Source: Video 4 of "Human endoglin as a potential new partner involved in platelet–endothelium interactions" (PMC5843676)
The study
The authors ask whether endoglin, a membrane glycoprotein of endothelial cells, can act as an adhesion molecule for human blood platelets. They test platelets on protein-coated surfaces and on cell monolayers, both without flow and under flow.

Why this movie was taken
It is one of three matching flow-chamber movies that differ only in the protein coating the channel: BSA, fibrinogen or the extracellular part of endoglin. From the file order this is the BSA channel, the control for nonspecific adhesion; no label in the frames confirms it. Washed human platelets labelled with calcein (green fluorescence) were perfused into a BioFlux microfluidic channel, left for 10 min without flow, then exposed to flow at 2 dynes/cm2 for 2 min. Flow runs from left to right. Single panel, fluorescence microscope, 10x magnification. Recording is described as real time, but no clock, frame interval or scale bar is given for the movie.

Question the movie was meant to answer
What do platelets on a BSA-coated surface do when exposed to flow?

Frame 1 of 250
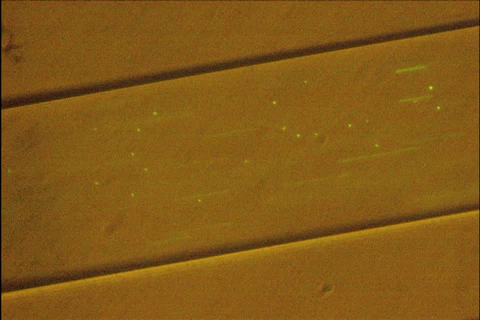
Human platelets are being tested here for whether they can hold on to a surface that should offer them almost nothing to grip. Platelets are small, anucleate cells that attach through receptors; the integrin αIIbβ3, for example, is known to bind fibrinogen, and human endoglin carries an RGD motif that integrins might recognise. Albumin is not a recognised adhesive ligand and is used to block surfaces, so if this is the BSA channel, as the file order suggests, any platelets that stay should reflect nonspecific sticking. Calcein, retained in the cytoplasm of cells with intact membranes, makes each platelet visible. After 10 min of settling, shear of 2 dynes/cm2, a low, vein-like level, pits drag against whatever bonds have formed.

Flow has evidently already begun: several platelets smear into streaks parallel to the channel walls, because they travel many cell diameters during one exposure. The fainter, longer streaks are probably platelets carried faster, above the focal plane. Roughly twenty others appear as sparse, separate points, with no obvious large aggregates. These platelets are barely moving within the exposure, so they are at or near the wall, but one frame cannot distinguish firm attachment from slow rolling or creeping. How many had settled before flow started is also unknown.

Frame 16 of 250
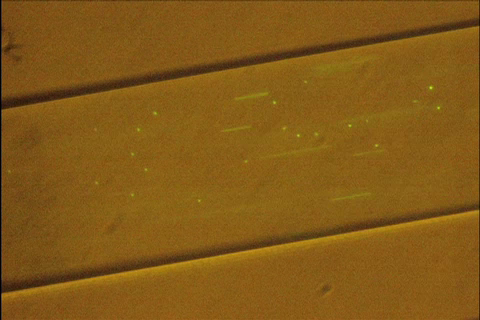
The platelets split into two populations: about twenty hold their ground against the flow, while the others are carried past without being captured. Every clearly visible point from the first frame is still in the same place, with no detectable rolling, creeping or detachment, and no passing platelet has come to rest. The stationary platelets are therefore held to the surface on this short timescale. On albumin, this probably reflects nonspecific contact or gaps in the coating, although integrin-dependent attachment cannot be excluded.

Two platelets can be followed from streak to streak as they pass near attached ones. They advance at a nearly constant rate, with no pauses to suggest transient tethering. Longer, fainter streaks cross faster, fitting platelets higher in the velocity profile. All traceable platelets travel right to left, opposite to the stated direction, so the displayed view may be flipped or rotated; this does not affect the adhesion reading.

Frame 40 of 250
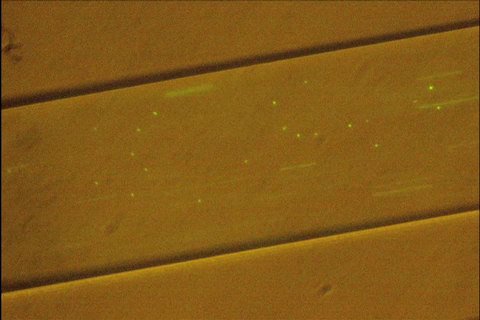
The attached platelets keep resisting the drag while the suspended ones are still carried past uncaptured. All of the roughly twenty stationary points keep their places, and none is gained, lost or shifted downstream.

The two platelets followed earlier have now gone on through the left-hand attached group. The path of one crosses an attached cell in projection, yet it neither stops nor dislodges that cell. Such crossings need not mean contact, since the passing cell may be above it. Even so, nothing suggests that attached platelets recruit others, which usually requires activation and bridging ligands such as fibrinogen.

A broad, bright streak near the upper wall moves faster than those two, so it is probably an out-of-focus platelet, or perhaps a small clump, higher in the channel. All traceable platelets keep a constant step from one exposure to the next; the longer advance between frames 32 and 36 simply spans two ordinary exposures. The flow is therefore steady, and the continued hold is not evidence of resistance to stronger shear.

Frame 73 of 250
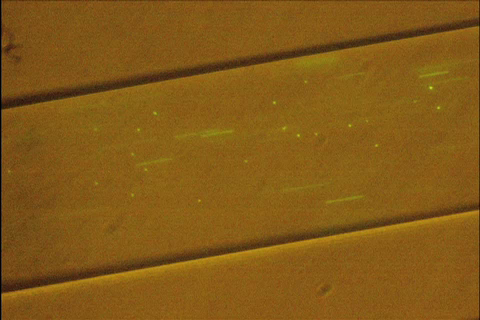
The settled platelets keep their grip and the suspended ones keep passing without being caught: all of the roughly twenty attached cells are still in place, and none has been gained, lost or shifted. No growth of attachment under flow suggests that they were held before recording began, probably during the static 10 min.

One sharply outlined, slow platelet, likely near the wall, gives a stronger test. Its path crosses three attached cells in projection (frames 57 to 62), yet it continues at its former pace and leaves them in place. This shows neither capture by attached platelets nor transient tethering, although contact cannot be confirmed.

A fainter, faster platelet catches up with another, overlaps it at about frame 67 and then pulls ahead. They probably travel at different heights in the velocity profile, and they do not join. The shorter advance between frames 57 and 62 is shared by the traceable platelets without shortened streaks, so it reflects frame timing rather than braking by adhesion.

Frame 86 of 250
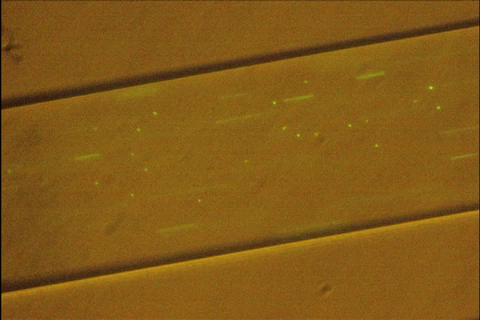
The platelet population stays divided: attached cells withstand the drag while new platelets keep arriving from upstream, and none is captured. All of the roughly twenty stationary platelets are still in place, although a few are dimmer and one is barely above background. With no displacement or clear loss, that dimming is more likely weak signal or slight bleaching than detachment.

The sharp platelet that had just been overtaken now passes very close to an attached cell in the left-hand group (frames 82 to 84). It then keeps nearly the same pace, with no visible pause, and leaves that cell in place. The faint platelet that overtook it moves farther ahead, supporting different heights in the velocity profile rather than binding. Streaks look longer and paler at frame 79 because neighbouring exposures are blended, not because flow surged.

Continued arrival without arrest suggests that platelet supply is not what limits attachment; passing cells probably lack sufficient wall contact, suitable ligand or activation.

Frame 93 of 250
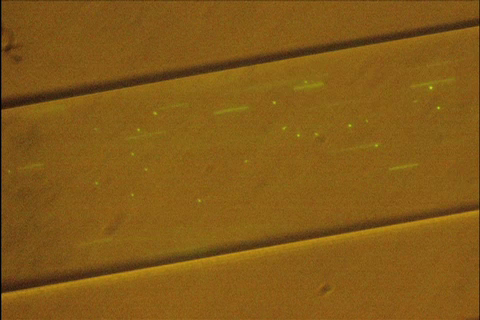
The attached platelets keep their hold while others sweep past them, and still none is captured. All of the roughly twenty stationary cells remain in place, with no clear gain or loss.

One attached cell now appears to trail a long, faint streak downstream, which could be mistaken for a pulled membrane tether or a platelet coming off. The streak is better explained by a separate, fast platelet that was just upstream at frame 91 and has largely crossed the attached cell in projection by frame 93. Another platelet crosses an attached neighbour near frame 91, yet advances about equally before and after. Neither crossing shows arrest or displacement, so weak bonds between platelets gain no support here, although the passing cells may be too high to touch. The identical views at frames 86 and 88 are a repeated exposure, not a pause in flow.

One dim cell in the left-hand group is brighter again, so its earlier dimming was probably signal fluctuation, not bleaching.

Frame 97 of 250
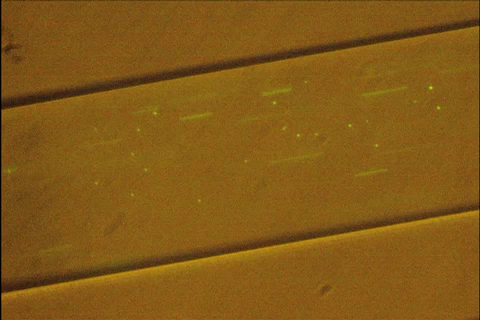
The attached platelets stay anchored while the suspended ones move on, and the streak that seemed to trail from one attached cell is now resolved: it belongs to a separate, fast platelet. That platelet has moved well clear downstream, leaving the attached cell in place with no visible strand between them, so this was neither a membrane tether nor a detachment. A second fast platelet has likewise cleared the bright attached cell it overlapped. All of the roughly twenty attached cells remain.

Frames 93 to 95 repeat one exposure, so the interval contains one real step. In it, traceable platelets advance by about their own streak length, the long-streak ones farthest. Each exposure therefore covers most of the interval, and a substantial pause from transient bonding should leave a shortened streak or bright spot. None is clear, although very brief contacts could be missed. These platelets are probably carried freely by the fluid, without bonds that measurably slow them.

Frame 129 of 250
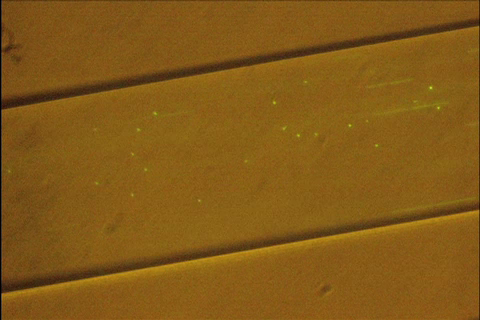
The attached platelets keep their grip while most of the suspended cells that were in view are washed out downstream, leaving no newly attached cell behind. Two sharp, slower platelets give the clearest tests: one reaches an attached cell in the left-hand group at about frame 108, the other crosses a lone cell near the lower wall at frame 113. Both go on, and both attached cells stay in place. Their advance roughly halves after frame 113, but equally for both and without shorter streaks, so this is frame timing rather than tethering.

The drag has not changed. Traceable platelets advance two normal steps between frames 121 and 126, but their streaks at 126 keep their usual length, which fits one missing exposure rather than a surge. The longer, paler streaks in the current frame are two neighbouring exposures blended together. The roughly twenty anchored cells show no displacement, but this is a hold against steady, not increased, shear. The channel is emptier even in the sharp view at frame 126, so this is probably a gap in the arrival of platelets.

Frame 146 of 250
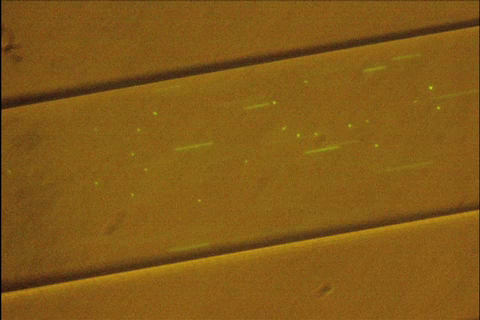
The attached platelets keep resisting the drag as fresh suspended ones arrive and pass uncaptured. All of the roughly twenty anchored cells hold their positions, and none is added. After frame 129 the traceable platelets advance in nearly equal steps, so the flow stays steady, and the emptier channel was temporary.

Three more crossings test capture. One platelet passes beside the right-hand attached cell (frames 140 to 143), another overlaps the upper middle cell at frame 143, and a third skirts the central group near frame 140. None shortens its streak or dislodges a neighbour. The first even speeds up slightly, perhaps by drifting into a faster fluid layer, whereas bonding should slow it. A faint streak follows it at a nearly fixed distance between frames 140 and 146, so it is a separate platelet at similar speed or a loosely linked partner, not a tether to the surface.

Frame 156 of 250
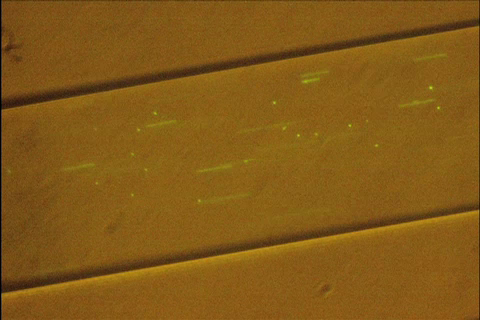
The attached platelets still hold against the drag, and none of the passing cells has clearly been captured, although one encounter is unresolved. All of the roughly twenty anchored platelets remain. One suspended platelet crosses an attached cell in the left-hand group, and the platelet that earlier passed the right-hand attached cell crosses the lone mid-channel cell; both continue at nearly unchanged pace.

The sharpest, slowest platelet, probably close to the wall, has just reached the attached cell near the upper wall. Its last step is slightly shorter, by about a tenth, while a faster neighbour, likely higher in the flow, keeps its speed. Brief contact or drift toward the wall could explain this, but so could measurement error. Its bright front coincides with the attached cell, so it does not itself show arrest.

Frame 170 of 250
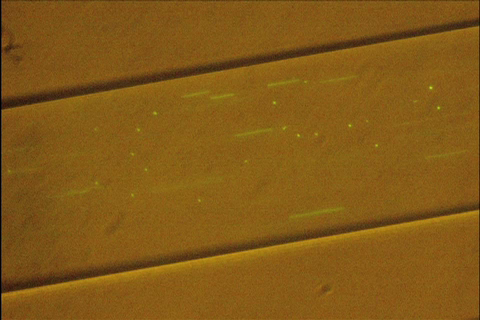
The encounter left open at frame 156 ends without capture: the sharp, slow platelet clears the attached cell near the upper wall and keeps an almost constant pace. Its faster neighbour overtakes it between the exposures at frames 156 and 160 and then draws ahead, so the two do not join and probably travel at different heights. The slightly short step was therefore measurement error or at most a fleeting contact, not the start of arrest.

A second platelet then crosses that same attached cell (frames 168 to 170), while others cross one in the central group and one at far left. All continue with nearly equal steps, and the roughly twenty attached cells stay put, so repeated passage over the same cells still gives no sign of recruitment.

The bright spot inside the right-hand streak at frame 156 is a dim, slightly elongated attached body, not an arrested cell: it stays as the streak moves on, and it has held the same place since the first frames. It is probably a weakly labelled platelet or pair that attached before recording began.

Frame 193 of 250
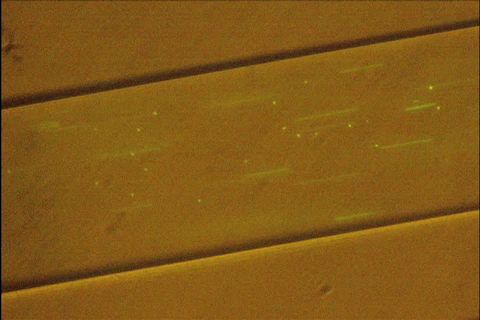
The attached platelets keep their hold while the suspended ones pass or leave and fresh ones arrive, and no new attachment is evident. All of the roughly twenty anchored cells are still in place, including the dim body near the right-hand pair, which supports its being a weakly labelled, attached platelet or pair.

One platelet crosses an attached cell in the left-hand group at frame 181 and is clear by 185, its streak not shortened. A sharper, slower one skirts the uppermost cell of that group and also moves on. The broad patch farther downstream is probably this platelet with a faster one drawing level in a parallel path, rather than a new aggregate.

The bright streak just downstream of the right-hand attached cell could suggest a tether or detachment. More likely it is a platelet that was upstream at frame 189, since the anchored cell has not moved. Two other streaks now end at attached cells, an outcome still open.

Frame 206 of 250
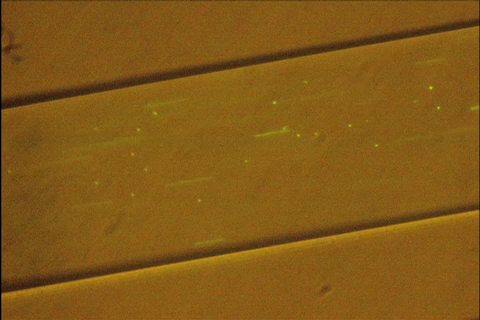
The attached platelets stay anchored while the suspended ones sweep past, and the contacts left open at frame 193 all end without capture. The bright streak beside the right-hand cell is a separate platelet: it leaves no strand, advances in nearly equal steps, and passes three or four anchored cells in projection. It now overlaps another in the central group, but most of its streak is already beyond it. The two streaks that ended at attached cells also moved on, and the broad downstream patch has left, so it was not an attached aggregate. All of the roughly twenty anchored platelets remain.

One platelet beside the lower wall seems to lose speed slightly, with a slightly shorter streak, while others keep pace. It may be drifting into slower fluid near that wall; adhesive braking is less likely without any stop. Another now has a bright front beside the uppermost left-hand cell, but its last step was not shortened, so this is not evidence of arrest.

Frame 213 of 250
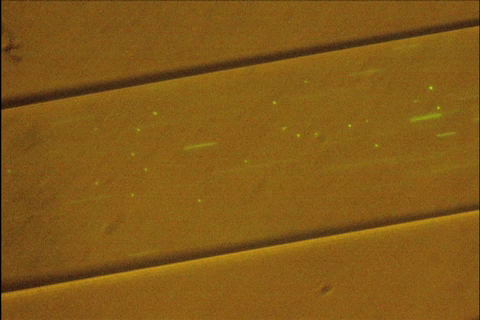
The platelets remain split between anchored and freely carried cells, and the contacts left open at frame 206 again end without capture. The bright platelet overlapping the central group pulls clear in two nearly equal steps, leaving the anchored cell behind it unmoved. The one beside the uppermost left-hand cell also moves on, and another passes a lower cell of that group at frame 211 without stopping. All of the roughly twenty attached platelets remain. The unchanged view through frame 208 is a repeated exposure, not a halt in flow.

The platelet near the lower wall keeps its pace instead of slowing further, so its earlier slight loss of speed was not adhesive braking leading to arrest.

Two new platelets enter from upstream. The brighter, broader one, possibly a small clump, skirts the lower right-hand attached cell with no shortening of its streak. The thinner one takes shorter steps, fitting slower fluid nearer the wall, so it should be a more sensitive test of capture downstream.

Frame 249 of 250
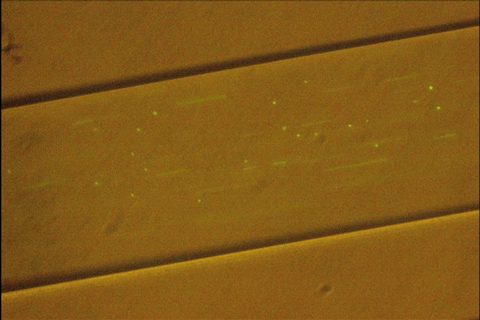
The platelets end as they began: the roughly twenty anchored cells, including the dim body, all resist the drag, while suspended cells pass without clear capture. The brighter, broader platelet crosses a central attached cell at frame 225 and one in the left-hand group at 237, then moves well clear. The thinner one gives the most sensitive test, because it is the slowest in view and so probably the closest to the wall. At frame 226 its streak coincides with an attached cell upstream of the central group; by frame 230 it is clear, at nearly its former pace, and that cell has not moved. It then passes below the central group.

The slow platelet may look halted at frame 249, but other streaks also keep their frame 243 positions while fainter new ones appear, so exposures are blended. Its own new streak lies farther downstream, beside the lone mid-channel cell. Its last steps shorten by about a fifth, beginning before it reaches that cell, so slower near-wall fluid is a likelier cause than bonding; this final contact remains open.

This surface therefore retains a few platelets but shows no visible recruitment, as expected if it is albumin. The retained cells probably stuck during settling; how many washed off before recording is unknown. Any endoglin-specific adhesion must be judged against this background in the matching channels.

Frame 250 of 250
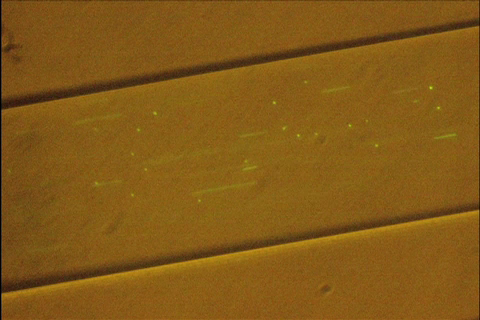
The anchored platelets keep their grip to the last frame, and the slow platelet that looked halted was still moving. Its earlier image has vanished and only the downstream streak beside the lone mid-channel cell remains, now sharp and of normal length. Frame 249 was therefore a blend of exposures, and this platelet had not arrested during its closest pass. The sharp streak farthest upstream, unchanged in position, was likewise already the newer image, not a newly stuck cell.

The traceable platelets advance about two streak lengths, slow and fast alike, which fits a skipped exposure at steady flow rather than adhesive drag on any one cell. One streak now ends at a cell in the left-hand group; it resembles a tether, but is probably a platelet that was upstream, carried onto that cell's position. Its outcome is not recorded. All of the roughly twenty anchored cells remain, so the conclusion stands: limited retention, without visible recruitment.

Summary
Adhesion under flow depends on whether a platelet's bonds to the surface, probably formed during the 10 min static settling, withstand drag. The frames carry no clock, so times are frame numbers. Flow is already running at frame 1, and the platelets form two populations that persist to frame 250. Twenty-one anchored platelets, counting a dim body near the right-hand pair that is present from the first frames, hold their positions without detectable rolling, creeping or detachment. Suspended platelets are carried past as streaks; well-tracked ones differ at least threefold in speed, probably reflecting their height in the flow.

Repeated crossings, such as at frames 57–62, 140–143, 156–170 and 206–213, end without arrest or displacement. The slowest platelet, probably nearest the wall, crosses an attached cell at frame 226 and goes on. Apparent tethers at frames 93 and 193 prove to be separate platelets. From one exposure to the next the shared advance is constant; the uneven steps reflect repeated, blended or missing exposures, so flow is steady and never surges.

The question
On this surface, BSA by the authors' video caption, a few platelets resist flow and the rest are swept past without visible capture. Frames 1, 86, 146, 193 and 250 show the same anchored cells, and the encounters at frames 156–170 and 226–230 show passage without arrest.

The movie answers the question partly. It is clear for behaviour during the recorded flow. It does not show how many platelets settled, how many washed off at flow onset, or whether the clip covers the full 2 min. The frames themselves do not confirm the coating. Counted the same way, the matching endoglin movie holds about 110 stationary spots, roughly five times more, but the fibrinogen movie only about 22, many of them clustered. Single fields therefore cannot rank the coatings; replicate counts are needed. One final crossing, in the left-hand group at frame 250, is unresolved. All three movies flow opposite to the stated direction on screen, so the view is probably flipped or rotated.

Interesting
1. Anchored platelets recruit no visible partners. They may be weakly activated or lack bridging ligand in washed suspension. I am confident about the absence of visible recruitment, but not its cause, because passing cells may be too high to touch. Staining for P-selectin and activated αIIbβ3, adding fibrinogen or an agonist, and imaging near the wall at higher magnification would test this.

2. Anchored platelets are absent from roughly the lower third of the channel, although suspended ones pass there (frames 86, 146, 193); in the endoglin movie attached cells reach that wall. Uneven settling or coating could explain this. I am fairly sure of the pattern but have only one small field. Labelled albumin, replicate channels and imaging before flow would separate the causes.

3. The retained platelets hold without creeping, unlike most of the population in view. They could be a pre-activated or damaged subset, or sit on coating defects; this is a guess. Stepwise shear, αIIbβ3 blockade, and activation and phosphatidylserine markers would distinguish these.

